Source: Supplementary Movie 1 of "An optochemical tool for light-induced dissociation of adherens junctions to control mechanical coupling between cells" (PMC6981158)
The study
The authors use small molecules to link two engineered proteins of cell-cell junctions inside living cells, and use light to cut the linker. The cells are human epidermoid carcinoma A431 cells lacking α-catenin. They express E-cadherin with its cytosolic tail replaced by a Halo tag, and α-catenin with its N-terminal part replaced by a SNAP tag. The linker here, Ha-pl-BG, joins Halo to SNAP and is cleavable by near-UV or 405 nm light.

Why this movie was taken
To test the light step at subcellular scale. Cells were kept in Ha-pl-BG overnight, imaged for 1 min, then a small rectangle over the contact between two adjacent cells was scanned with a 405 nm laser. Left panel, red: mCherry-tagged α-catenin construct. Right panel, green: GFP-tagged E-cadherin construct, same field. Live fluorescence imaging; the printed clock runs from -01:00 to 05:00 min, with the scan at about 00:00. The frame interval may not be constant. The supplement mentions a white rectangle marking the scanned area. Scale bar 10 µm.

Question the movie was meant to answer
What, if anything, happens to the two proteins and to the cells at the scanned contact and at the contacts not scanned, and when?

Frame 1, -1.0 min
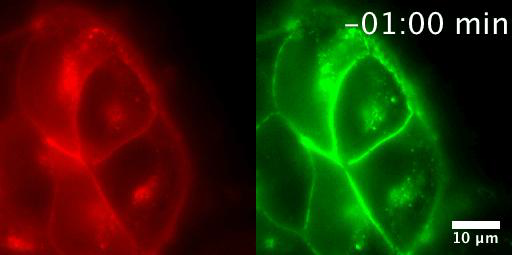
These A431 cells hold together through a chemically built version of the adherens junction. Normally, E-cadherin ectodomains bind across the contact while the cytosolic tail recruits β-catenin, then α-catenin, which binds actin. Here that chain is replaced: Ha-pl-BG joins tail-less E-cadherin-Halo directly to SNAP-α-catenin lacking its N-terminal part, the region that normally binds β-catenin. The linker should therefore be α-catenin's main route to cadherin, and cutting it at one contact tests whether α-catenin leaves while cadherin stays, and whether adhesion survives without the actin connection.

Before the scan, the cells form a cohesive cluster after a night in linker. E-cadherin lines continuous, fairly straight contacts that converge where several cells meet, with no obvious gaps between neighbours. α-Catenin follows the same borders, more faintly and over a cytoplasmic haze, as expected if linked molecules sit at the membrane alongside an unlinked pool; colocalization alone does not prove linkage. The smooth contacts fit junctions anchored to actin, though actin and tension are not shown. Both proteins also occupy clustered intracellular spots, probably secretory or endosomal compartments. Contact intensity varies before any light cut, so each border must be compared with its own baseline.

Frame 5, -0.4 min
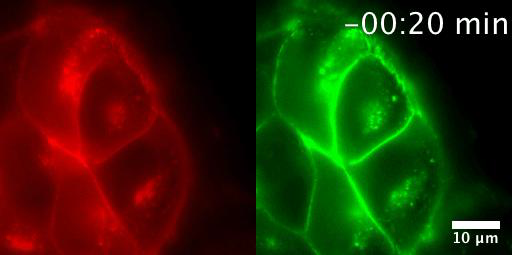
The junctions hold steady over these 40 seconds before the scan. E-cadherin still lines every contact without a break, α-catenin still follows the same borders, and the meeting points between cells stay where they were. Routine imaging is therefore not visibly releasing α-catenin, as expected for a linker cut by near-UV or 405 nm light. This steadiness does not mean the molecules are fixed in place: individual proteins could be exchanging within a contact at constant total amount, which these images cannot resolve.

The intracellular pool is livelier. E-cadherin-bearing spots rearrange between frames, in the clusters inside the cells and beside the curved contact around the uppermost enclosed cell, probably vesicles in ordinary traffic, with some moving in and out of focus. Slight sharpening of some borders is also within focus variation and is not evidence of recruitment. A light effect would have to exceed this background, as a sustained loss of α-catenin confined to the scanned contact.

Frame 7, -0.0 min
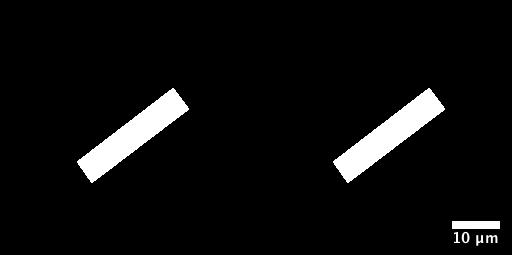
The 405 nm light now falls on one junction, the contact between the enclosed cell and its neighbour toward the lower right. The marked area runs the full length of that border, from the inner meeting point of several cells to the outer edge of the cluster. Light there should cut Ha-pl-BG on both sides of the contact, since each cell carries its own linked E-cadherin and α-catenin. It should also cut linked molecules in the strip of cytoplasm beside it and at the ends of adjoining contacts.

The frame shows only the target, so neither protein's response can be read yet. If cleavage works, α-catenin should leave this border for the cytosol, probably within seconds, while E-cadherin stays. The 405 nm light could also bleach mCherry, so dimming alone would be ambiguous; a matching gain in nearby cytoplasm would favour release. The enclosed cell's other, curved contacts are the internal control.

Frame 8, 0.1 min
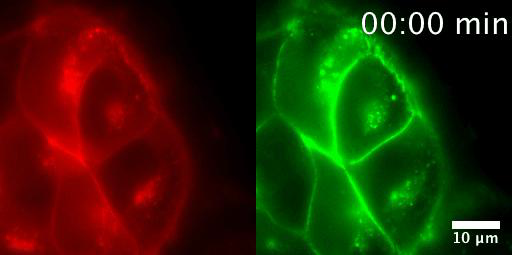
Most α-catenin has left the scanned contact by the first image after the light, while E-cadherin stays. Along the border between the enclosed cell and its lower-right neighbour, the α-catenin line loses more than half its height above the surrounding cytoplasm and gives way to diffuse haze, yet E-cadherin still draws a bright, continuous line only about a tenth dimmer than before. The contacts not scanned, including the long border running down from the inner meeting point, keep both proteins nearly unchanged, so the loss is local.

The likely cause is cleavage of Ha-pl-BG, freeing α-catenin to diffuse into the cytosol of both cells within seconds. The small E-cadherin dip at this border alone suggests that the light also bleaches some fluorophore. The haze beside the line dims by only a few per cent, so bleaching is a poor sole explanation for the α-catenin loss, although fast cytosolic diffusion could refill a bleached zone. No clear cytoplasmic gain can be judged.

The cells remain joined without a gap. E-cadherin ectodomains probably still hold the membranes together, although this is too early to tell whether adhesion survives losing its actin link.

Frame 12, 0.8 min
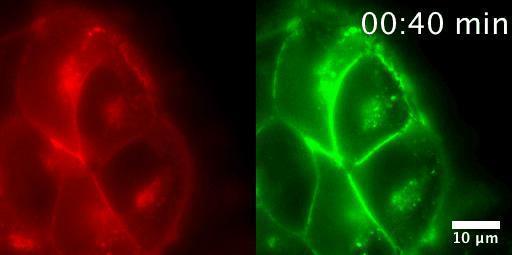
The scanned contact is beginning to come apart at its ends, about 20 to 40 seconds after it lost most of its α-catenin. E-cadherin's small dip after the light has recovered by about 30 s, probably through GFP recovery or movement of unbleached molecules in the membrane, so cadherin is not being lost along the middle of the contact. Its inner end, however, draws back from the meeting point of several cells, widening a dim notch that was already present before the light, and the border loses its bend and becomes straighter. The outer corner holds until about 30 s, then becomes fainter and beaded.

α-Catenin has not recovered at this border, while the curved contact and the rest of the long lower border keep both proteins. The top of that lower border has also pulled slightly away from the meeting point, where the marked light area reached it.

Probably, E-cadherin bonds without an actin link resist load poorly, so tension from neighbouring cortices peels the contact from its corners, where pulling concentrates. Local membrane tilt or focus could contribute. By 40 s the cytosolic α-catenin signal also shows a small dim spot at the meeting point, so the cell bodies may already be parting there.

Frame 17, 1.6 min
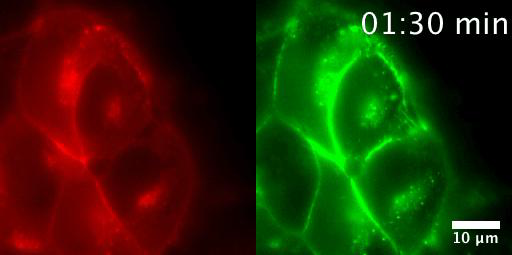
The scanned contact keeps peeling from both ends, so adhesion there is shrinking rather than failing all at once. Over these 50 seconds the sharp E-cadherin line shortens by about half, from roughly 14 to 7 µm: several micrometres are lost at the outer end within ten seconds of 0:40, then both ends recede steadily. The inner end draws about 2 µm further from the meeting point, where a dim pocket widens. The remaining middle stays bright, and α-catenin does not reappear there.

Cytosolic α-catenin shows that the cell bodies themselves are parting where the E-cadherin line has gone: the dark pocket at the meeting point deepens, and from about 1:10 to 1:20 a second dark cleft opens near the outer corner.

The surviving segment changes from straight to bowed toward the enclosed cell as the lower-right cell rounds, probably because its cortex is still contracting but is no longer coupled to its neighbour's through this border. At the outer corner, fine E-cadherin-bearing strands span the region the enclosed cell's edge is leaving, resembling retraction fibres or membrane tethers still stuck at points.

The curved contact and most of the lower border stay joined with both proteins, which argues against general cell collapse. Their E-cadherin lines broaden only slightly and together, as focus variation would produce.

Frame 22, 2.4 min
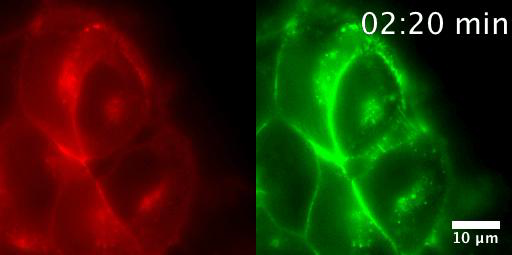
The last firm stretch of the scanned contact gives way, so the two cells are now largely separated along it. E-cadherin's bright middle segment thins by 1:40, turns patchy by 1:50, and by 2:00 to 2:10 is a scatter of spots and fine strands running crosswise between two fainter cell edges. Cytosolic α-catenin outlines the two cells separately at both ends, where the clefts at the meeting point and toward the outer corner have grown deeper. Over the middle third no clear α-catenin cleft shows yet, so the cell bodies may still touch or overlap there.

The final loss is faster than the steady peeling before it: the sharp line goes from about 7 to under 1 µm in 40 seconds, roughly twice the earlier pace, and it now fades throughout its length instead of only at its ends. Probably fewer bonds share the load as the contact shrinks. The strands are probably membrane tethers or retraction fibres where E-cadherin clusters still hold, so separation is incomplete. Elsewhere, separating cells often stay joined by membrane tethers with cadherin at their bases, which suggests that cytoskeletal anchoring fails before the cadherin-cadherin bonds do [PMC3722483].

The curved contact and most of the lower border keep both proteins and remain joined, so detachment stays confined to the light-marked area.

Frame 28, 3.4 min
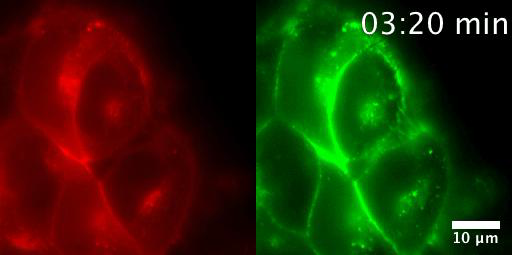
Separation has slowed into clean-up: the scanned contact loses its last bright attachments without re-forming. Most of the E-cadherin strands and spots crossing its middle fade by about 2:40 to 3:00, leaving a diffuse band with faint puncta between the cell edges. Remaining tethers have probably broken or retracted, while E-cadherin freed from partners across the contact spreads through the membrane; endocytosis or focus change could also contribute. Near the outer corner, oblique strands still span the gap, so some thin membrane connections persist.

The cell bodies move little now, and the dark cleft in the α-catenin signal remains. Probably most of the local tension was relieved during peeling, leaving the cells held in their new shapes by their cortices and other attachments. α-Catenin does not re-form a shared junctional line, consistent with a cut linker that cannot be quickly replaced.

The enclosed cell's left-hand curved contact and the long lower border remain joined and keep both proteins, so failure does not spread through the cluster.

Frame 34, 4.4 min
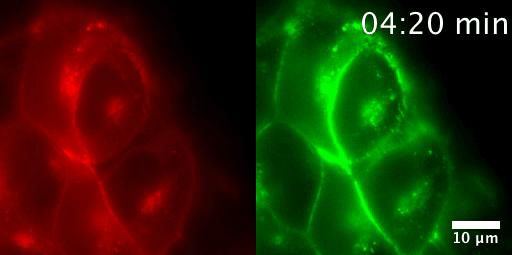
Most of the long tethers at the outer corner are no longer visible by the end of this minute, continuing the separation that began at the scanned contact. Until about 4:00, fine E-cadherin-bearing strands still reach from the enclosed cell's edge to the corner of its lower-right neighbour, one of them drawn out long and straight as if under tension. By 4:20 those long spans are not seen, and mainly short stubs remain along the enclosed cell's side. The strands probably broke or retracted, but a small focus change could hide some, so a few connections may persist.

Along the rest of the scanned contact, E-cadherin remains a diffuse band with a few puncta, probably dispersed in tilted or overlapping free membrane. α-Catenin still shows two separate cell edges and no shared line, so there is no molecular sign of repair more than four minutes after the cut. The dark cleft between them does become shallower, and its pocket at the meeting point narrows to a slit. The relaxed cell edges may be spreading back toward or over each other, which brings membranes closer without rebuilding a junction.

The cell bodies otherwise barely move, and the curved contact and most of the lower border keep both proteins. Adhesion therefore still fails only where the light was aimed.

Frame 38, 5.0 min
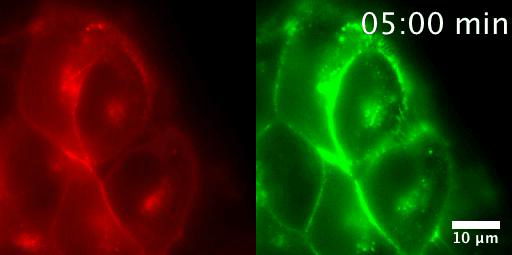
The separated cells hold their new shapes, and no junction re-forms between them over the last 40 seconds. α-Catenin still outlines two separate edges with no shared line; the dark cleft between them persists but stays narrower than at its widest, so the edges are closer together without reconnecting. E-cadherin along the scanned contact looks brighter and more granular at 5:00, but the whole field brightens by a similar fraction, so this is not evidence of new adhesion. The long strands to the outer corner have not returned, though short ones lower in the gap still reach toward the lower-right cell, so a few tethers may persist.

Overall, most α-catenin left within seconds, E-cadherin stayed, and the contact then peeled apart over about two minutes. This supports E-cadherin binding alone being too weak to hold these cells without its α-catenin link, probably because load is no longer shared with actin. The enclosed cell's left-hand contact and the long lower border remain joined, except where the lower border's top, inside the lit area, opened by about 2 µm. That argues against general light damage. In the paper's companion movie with a photostable linker, 350 nm light over the whole field left junctions intact, which makes photodamage less likely, although the 405 nm scan itself has no such control here.

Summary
In these A431 cells, E-cadherin ectodomains bind across each contact, and Ha-pl-BG should link tail-less E-cadherin to α-catenin and so to actin. From -1:00 until the scan, both proteins lined steady contacts and the cells held together. At about 0:00, 405 nm light covered the border between the enclosed cell and its lower-right neighbour. By the first image afterwards, α-catenin's line there had lost more than half its height and become diffuse haze while E-cadherin stayed, as expected if the linker was cut and α-catenin entered the cytosol. E-cadherin adhesion then failed in stages. The contact drew back from its ends from about 0:20–0:40, and by 1:30 only a bowed middle segment, about half the length at 0:40, remained bright. Cytosolic α-catenin showed the cell bodies parting at the meeting point from about 0:40 and near the outer corner from about 1:10–1:20. The last segment broke into spots and strands by about 2:00–2:10. The cells then moved little through 5:00, with no shared α-catenin line re-forming. Cortical tension probably drove the peeling, since actin could no longer reinforce the contact, but neither actin nor force was imaged.

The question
The movie answers the local question clearly and the mechanism partly. At the scanned contact, most α-catenin is lost by the first image after light, E-cadherin persists, and the cells then largely separate over about two minutes. The frames at -1:00, just after the scan, 1:30 and 2:00–2:10 show this sequence; 3:20 and 5:00 show no repair. Unscanned contacts, including the enclosed cell's left-hand border and the long lower border, keep both proteins and stay joined; only the lower border's top, which lay inside the lit area, opens by about 2 µm. Bleaching may add to the dimming: E-cadherin's line dips by about a tenth at the scanned contact and recovers by 0:30, whereas α-catenin does not. The paper's companion movies support linker cleavage. Under 350 nm light over the whole field, α-catenin leaves the junctions with Ha-pl-BG but stays with a photostable linker, and those cells remain joined. The local 405 nm dose is not controlled in this way.

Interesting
First, the contact peels from its ends, while its middle keeps bright E-cadherin until a final loss at about twice the earlier steady pace. Load may concentrate at the corners, then on fewer remaining bonds. The pattern is clear, the cause a guess; cutting only the middle or one end, or lowering myosin activity beforehand, would test it.

Second, fine E-cadherin-bearing strands span the opening; the long ones disappear by 4:20, and short ones remain near the outer corner to 5:00. They may be membrane tethers or retraction fibres held by surviving cadherin clusters. In other cells, such tethers suggest that adhesion fails at the cytoskeletal anchor while cadherin bonds across the contact stay intact [PMC3722483]. I am fairly sure the strands exist, less sure what they are; membrane and actin markers, calcium chelation and z-stacks would help.

Third, the α-catenin cleft at the meeting point grows until about 2:20–3:00, then narrows to a slit by 4:20–5:00 without a junction re-forming. The cells may spread back over each other once tension is relieved, yet fail to reconnect without the linker. Confidence is moderate because this is a single plane; z-stacks, a membrane marker and adding fresh linker after the cut would test it.

